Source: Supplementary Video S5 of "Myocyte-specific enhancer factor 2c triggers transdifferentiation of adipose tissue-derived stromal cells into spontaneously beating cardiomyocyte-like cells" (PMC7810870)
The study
The authors isolate the stromal vascular fraction (SVF) from the inguinal subcutaneous fat of adult C57BL/6J mice, grow it as a primary culture on uncoated plastic in a minimal medium without added inducing factors, and ask what cell types arise and what properties they have.

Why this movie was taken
It is one of a series of live recordings of primary SVF cultures at days 12, 14, 20 and 28, and shows a colony at day 28, the last of these ages. The cells are unmodified and, as far as stated, untreated. The image is grey-scale phase contrast, one panel, with no fluorescent marker, so brightness reports only optical structure. No clock, scale bar or label is visible in the supplied frames; frame interval and scale are not given. About 78 of the 148 frames are distinct, so some are repeats.

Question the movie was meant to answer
What does a colony look like at this age, and do its cells show any movement; if so, where, and with what pattern in time and space?

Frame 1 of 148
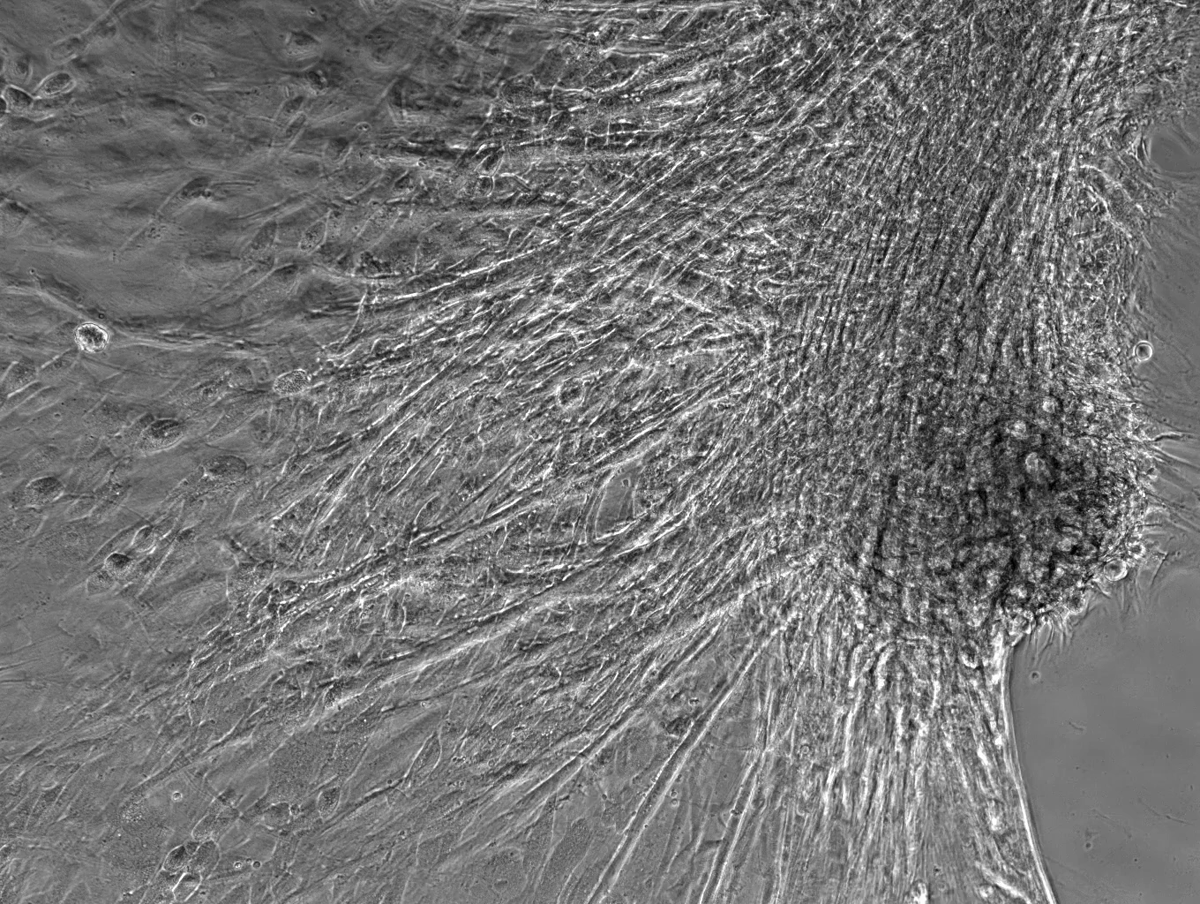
By day 28 the adipose stromal cells have built a thick, multilayered colony. The SVF they came from is the non-adipocyte portion of fat: preadipocytes and mesenchymal progenitors, fibroblasts, endothelial cells, pericytes and smooth muscle cells, and immune cells. In culture the adherent progenitors proliferate, lay down matrix and pull on it and on each other, and some can differentiate without added inducers. In another study, crude mouse SVF in semi-solid culture gave clusters with spontaneously beating, muscle-like cells (PMC4206990), so the movie asks whether any cells here move on their own, and whether they do so singly or together.

Here the cells have piled into a dense mound, dark because many layers scatter the light, with rounded cells at its surface. Long, parallel, spindle-shaped cells or bundles converge on it in two fans, a lower fan that borders bare plastic and a broad side fan, while flat, spread cells form a thin sheet farther out. The smooth, concave free edge of the lower fan suggests a layer under tension between anchored points, probably from actomyosin pulling. That alignment would suit muscle-like cells passing force along a shared axis, but crowded fibroblasts align the same way, and phase contrast cannot identify the lineage. I see no clear large lipid droplets of mature adipocytes. A single frame cannot show whether anything contracts, or whether the colony is at rest or already shortened; it only gives a geometry for comparison.

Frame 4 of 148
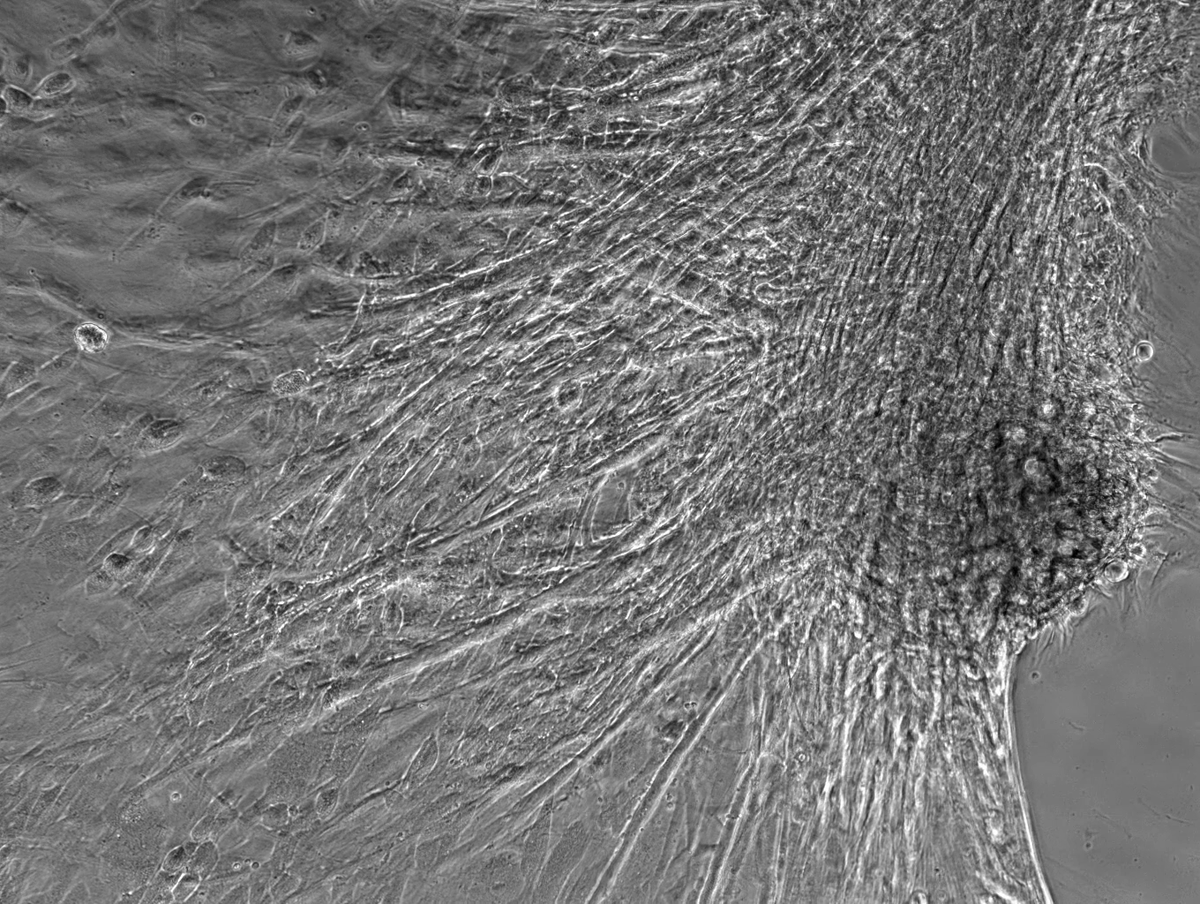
The mound is moving as part of one connected piece of tissue, while the particles on the bare plastic stay put, so this is not drift of the dish. Its junction with the lower fan slides toward that fan from the very first frames, in steps that grow larger. The rounded cells on the mound follow by about half as much, and nearby flat cells ease slightly outward, away from the mound. The side of the mound facing the spindle cells turns a little paler. Such a shared, graded movement fits a contraction or relaxation passed through linked cells better than migration, which would normally move cells independently.

Underlying it is probably a change in actomyosin tension, perhaps set by calcium and coordinated by electrical coupling. Neither is visible here, and the paling could reflect altered thickness or focus. I cannot yet tell whether the lower fan is pulling the mound or the tissue above is letting go, so frame 1 may show either a resting or a shortened state. One displacement is not yet rhythm; recurrence would show beating.

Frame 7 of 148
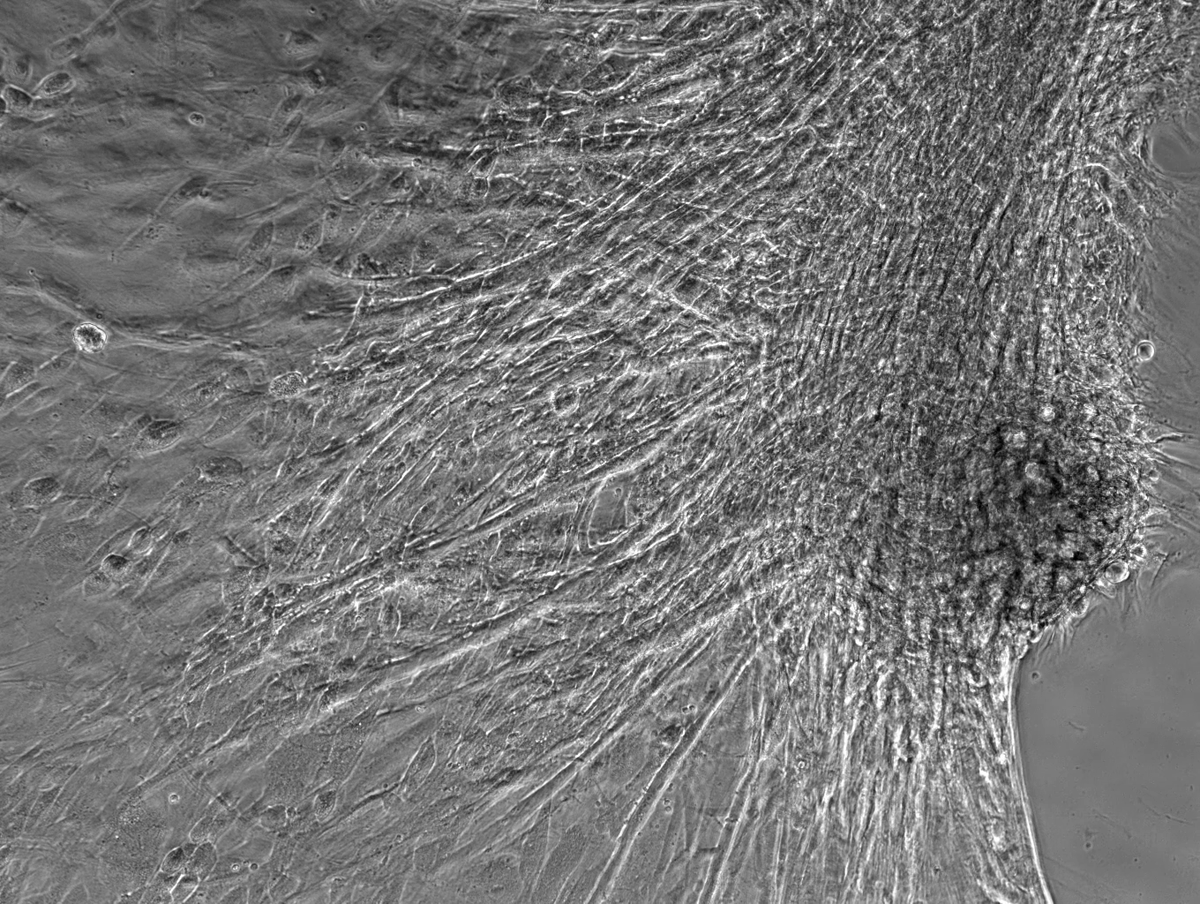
The colony is still moving in the same direction, but it is now slowing. The junction between mound and lower fan continues toward that fan in smaller steps, the mound's surface cells follow by about a third as much, and the corner of the free edge moves with them. The tissue between surface and junction is therefore lengthening. Nearby flat cells keep easing outward from the mound, by less, while the bare plastic stays fixed, so the cells are mechanically joined and strain fades with distance.

A lengthening that decelerates looks more like relaxation from an earlier shortened state than like a pull by the lower fan. The upper part of the lower fan looks more crumpled, which suggested slack or active shortening, but its cells have spread slightly farther apart along the fan, so it is not shortening; a change in height may explain the texture. If this is relaxation, actomyosin force is probably falling while stretched matrix and anchored cells pull the tissue out again. The contraction itself was not seen, and a repeating beat is not yet shown.

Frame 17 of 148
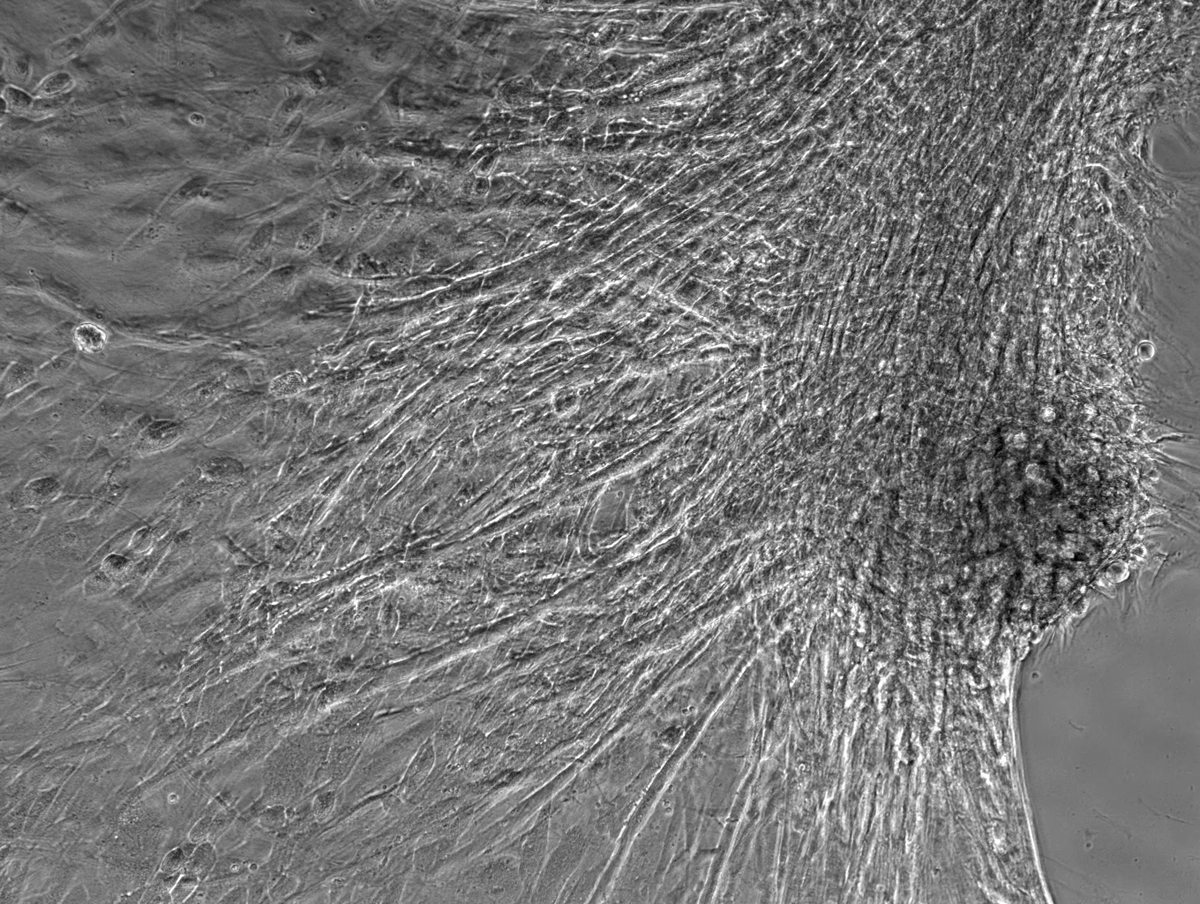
A separate part of the colony contracts: the side fan shortens while the mound is almost at rest. The mound's surface cells, its junction with the lower fan and the free-edge corner have settled to a slow residual creep, so the earlier displacement has reached a plateau.

Near the end of the interval, within about two frames, the outer part of the side fan is drawn along its axis toward the upper colony, and the bundles at the fan's upper, inner end move the opposite way, toward it. The oblique bundles between look straighter and more sharply separated. Nearby flat cells are pulled slightly inward. Because the two ends approach each other, the fan is actively shortening, by roughly 1–2% over its outer half, rather than being towed or stretched by the denser tissue, which is not moving; focus alone would not move opposite ends toward each other. The shortening is still present at the end.

The driver is probably actomyosin in linked cells, perhaps switched on by calcium. Its timing suggests that this group can be activated without the mound. No cycle has yet repeated.

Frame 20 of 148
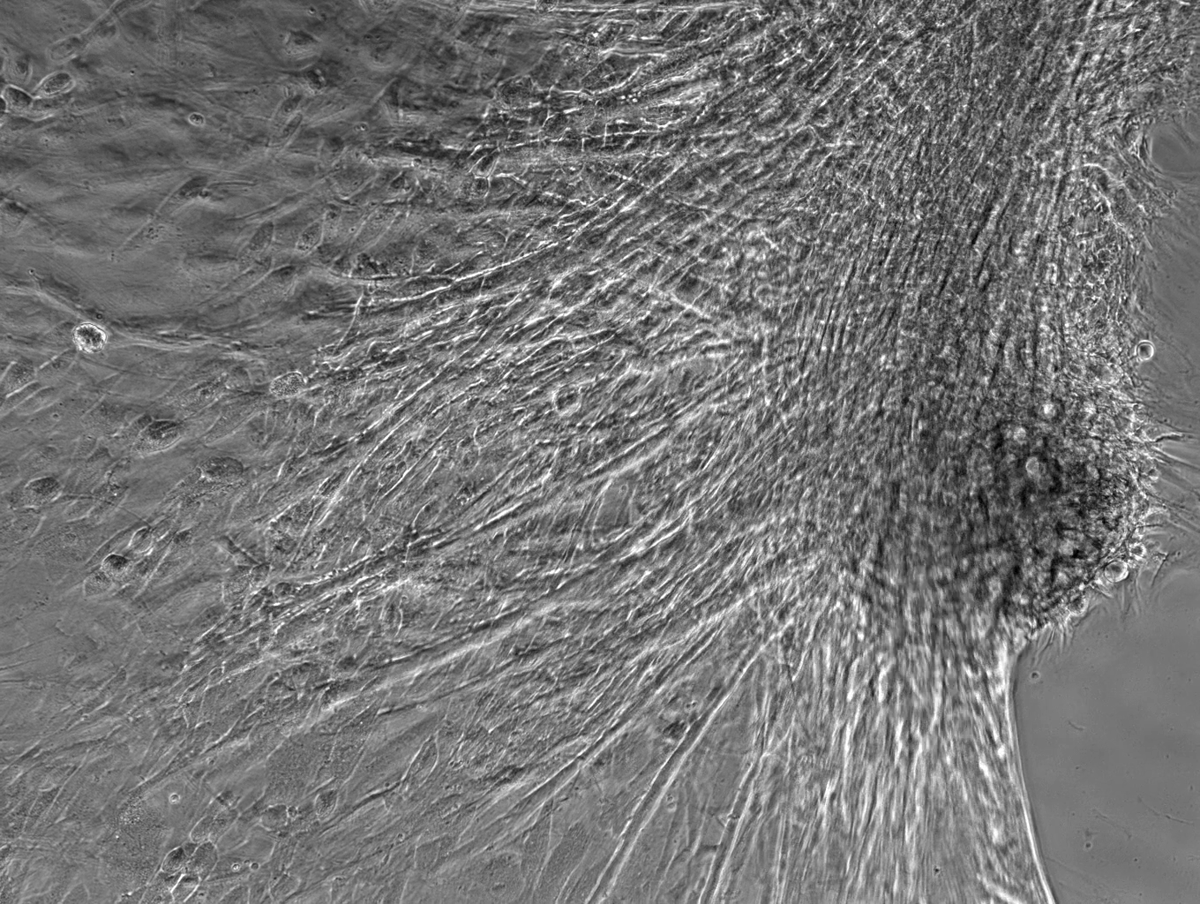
A fast contraction has now begun in and around the mound, reversing the earlier slow movement. The mound and lower fan hold still for most of the interval while the side fan starts to let go of its own shortening. Then, within a single frame, the lower fan, its junction with the mound and the inner ends of the nearby side bundles streak along their own axes. Tissue moving fast during the exposure explains this better than defocus, because the flat cells and bare plastic stay sharp. The junction jumps away from the lower fan, the mound's surface cells shift the same way by about a third as much, and the free-edge corner is pulled inward and toward the mound.

The lower fan moves with the junction rather than lagging behind it, so it is being carried toward the mound by shortening elsewhere; its straighter look is mostly the streaking. This favours reading the opening movement as relaxation. Near-simultaneous movement across bundles suggests synchronised, probably calcium-triggered actomyosin contraction, as in coupled muscle-like cells. The side fan shortened about five frames earlier, but one pairing cannot show that it is the trigger.

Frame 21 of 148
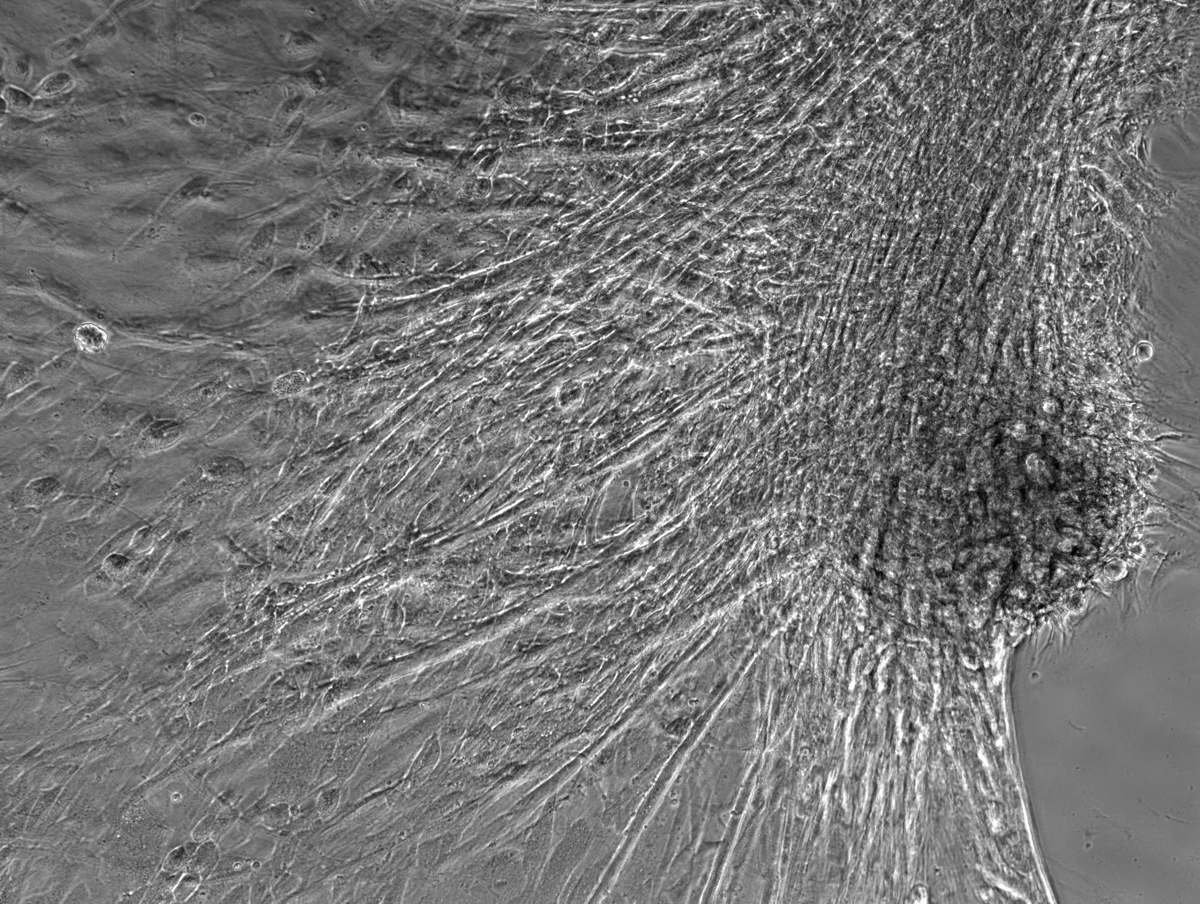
The contraction has completed its stroke, leaving the colony compacted. About as much movement happened in this one frame as in the last: the junction has gone more than twice as far from the lower fan as the mound's surface cells have, and the free-edge corner has travelled well inward and toward the mound. The streaking is gone, so the fast phase is over. Since cells farther up the colony hardly move and displacement grows steadily toward the lower fan, the shortening is spread along the thick band that runs through the mound, rather than the mound being towed as a block. The side of the mound facing the spindle bundles is slightly darker and more folded, as expected if layers bunch, though focus may add to this.

The bundles beside the mound look wavy, so the straightness in the previous frame was at least partly motion blur. The side fan has lost its own earlier shortening and is now pulled along with the mound. Nearby flat cells are drawn slightly inward, so force reaches them weakly. Fast shortening fits calcium-driven actomyosin in linked, muscle-like cells; relaxation and repetition are still to be shown.

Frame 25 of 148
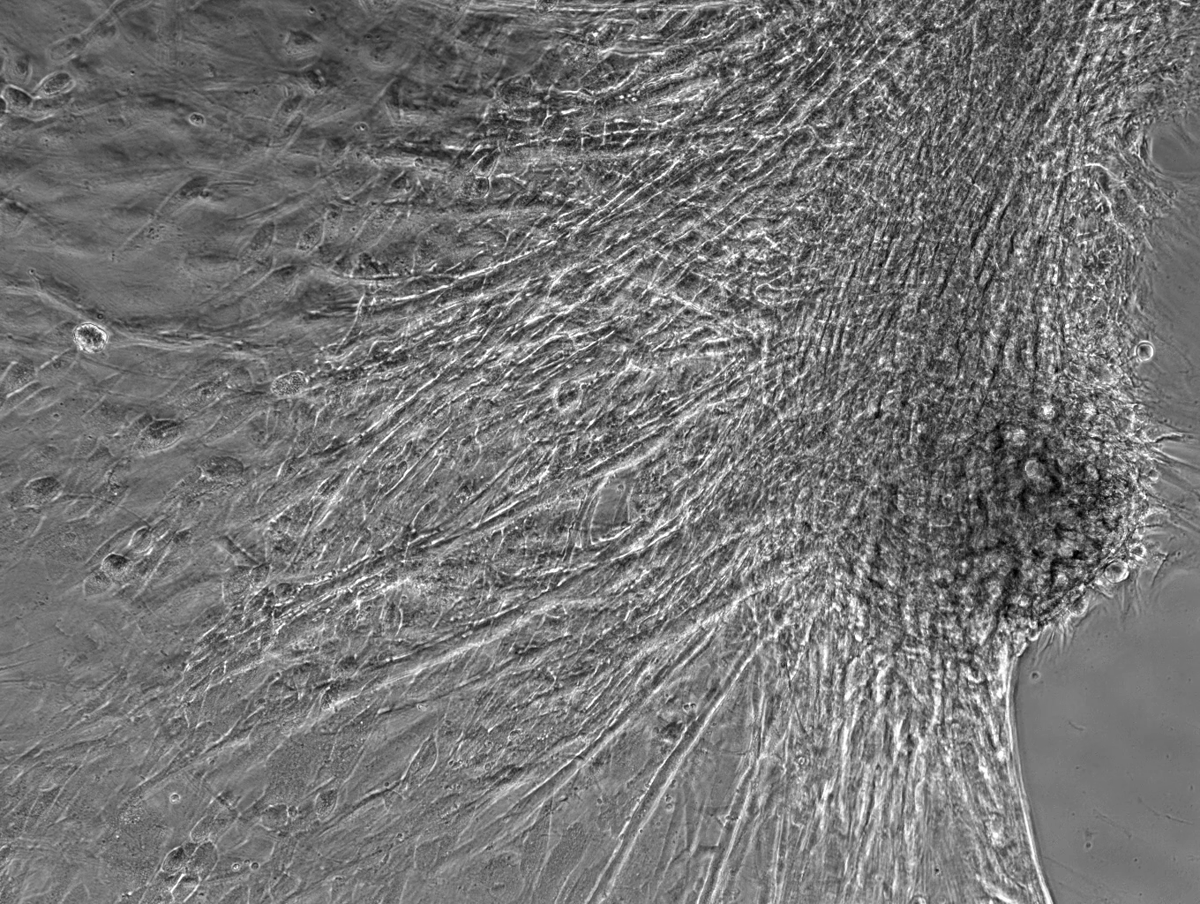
The colony is now relaxing. After about one frame at full shortening, the junction between mound and lower fan moves back toward the lower fan over successive frames, has recovered more than half of its displacement and is still moving at the end. The mound's surface cells go the same way by a smaller amount, so the tissue between them lengthens again, the reverse of the uneven shortening in frame 21. The free-edge corner follows, and the nearby flat cells that were pulled in ease outward. The mound becomes slightly paler on the side facing the spindle bundles, as expected if bunched layers thin and spread, though focus may contribute.

Shortening was abrupt and release is gradual, which suits actomyosin force decaying, probably as calcium is cleared, while stretched matrix and anchored bundles pull the tissue back. The same direction, uneven spread and paling in frames 4 and 7 now make that opening movement more likely a relaxation after an unseen contraction. Contraction and reversal are thus linked, but only one contraction of the mound has been seen directly, so regular beating remains unproven.

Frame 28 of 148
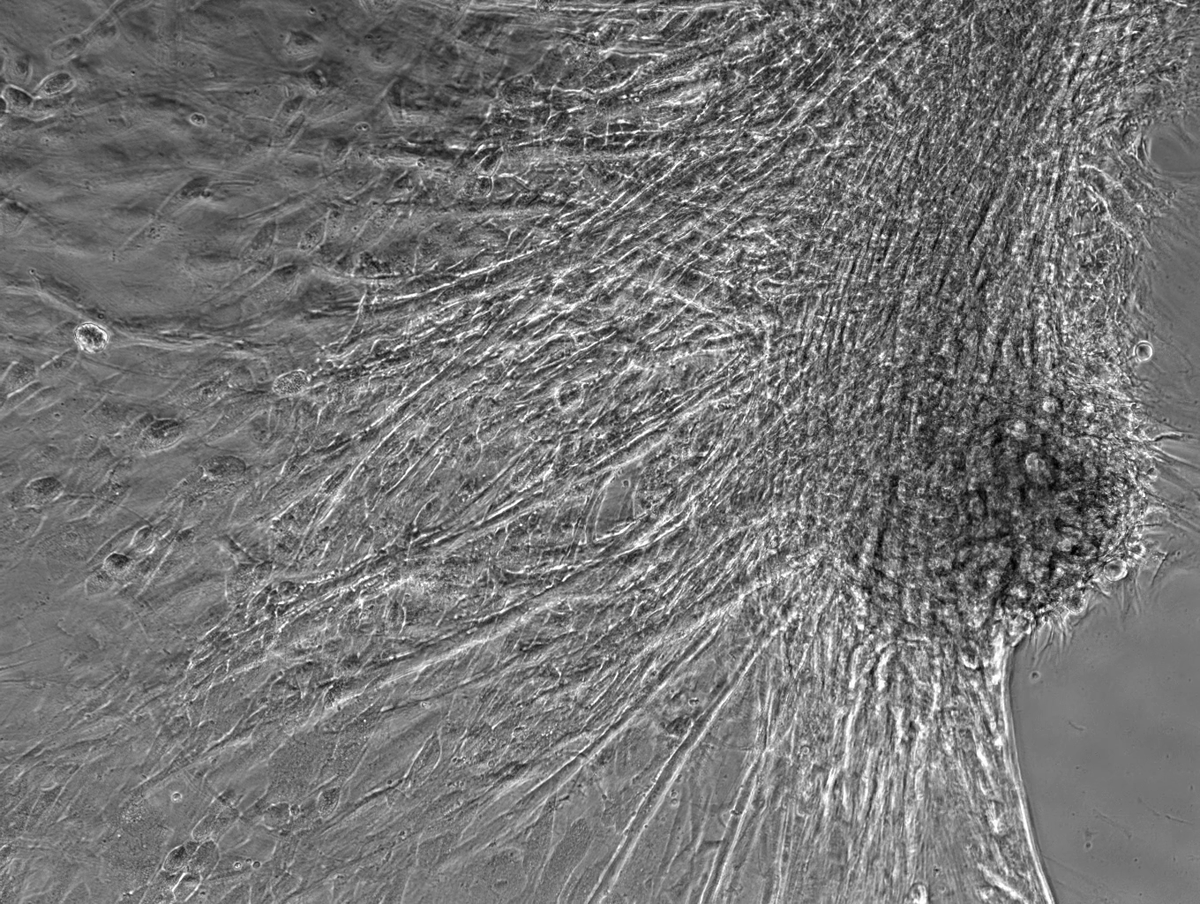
The colony has contracted a second time, so the first was not an isolated twitch. The mound was still relaxing when, within one frame, the lower fan, its junction with the mound and nearby side bundles streaked along their axes again; by this frame they are sharp and shifted. As before, the junction moves away from the lower fan more than twice as far as the mound's surface cells do, the free-edge corner is drawn inward, and the mound folds and darkens slightly on its spindle side.

This time the side fan shortens along with the mound, about one frame behind it, and its outer part and the nearby flat cells are pulled inward farther than in the first contraction. The two groups can therefore act together as well as separately. A recurring calcium rise driving actomyosin, spread through gap junctions or by stretch, is possible, and phase contrast shows neither.

Without stated stimulation, spontaneous, muscle-like beating is now the best reading, though the lineage remains unknown. The two rapid phases are about seven frames apart, but none was seen between the opening relaxation and frame 20, so a steady rhythm is not established.

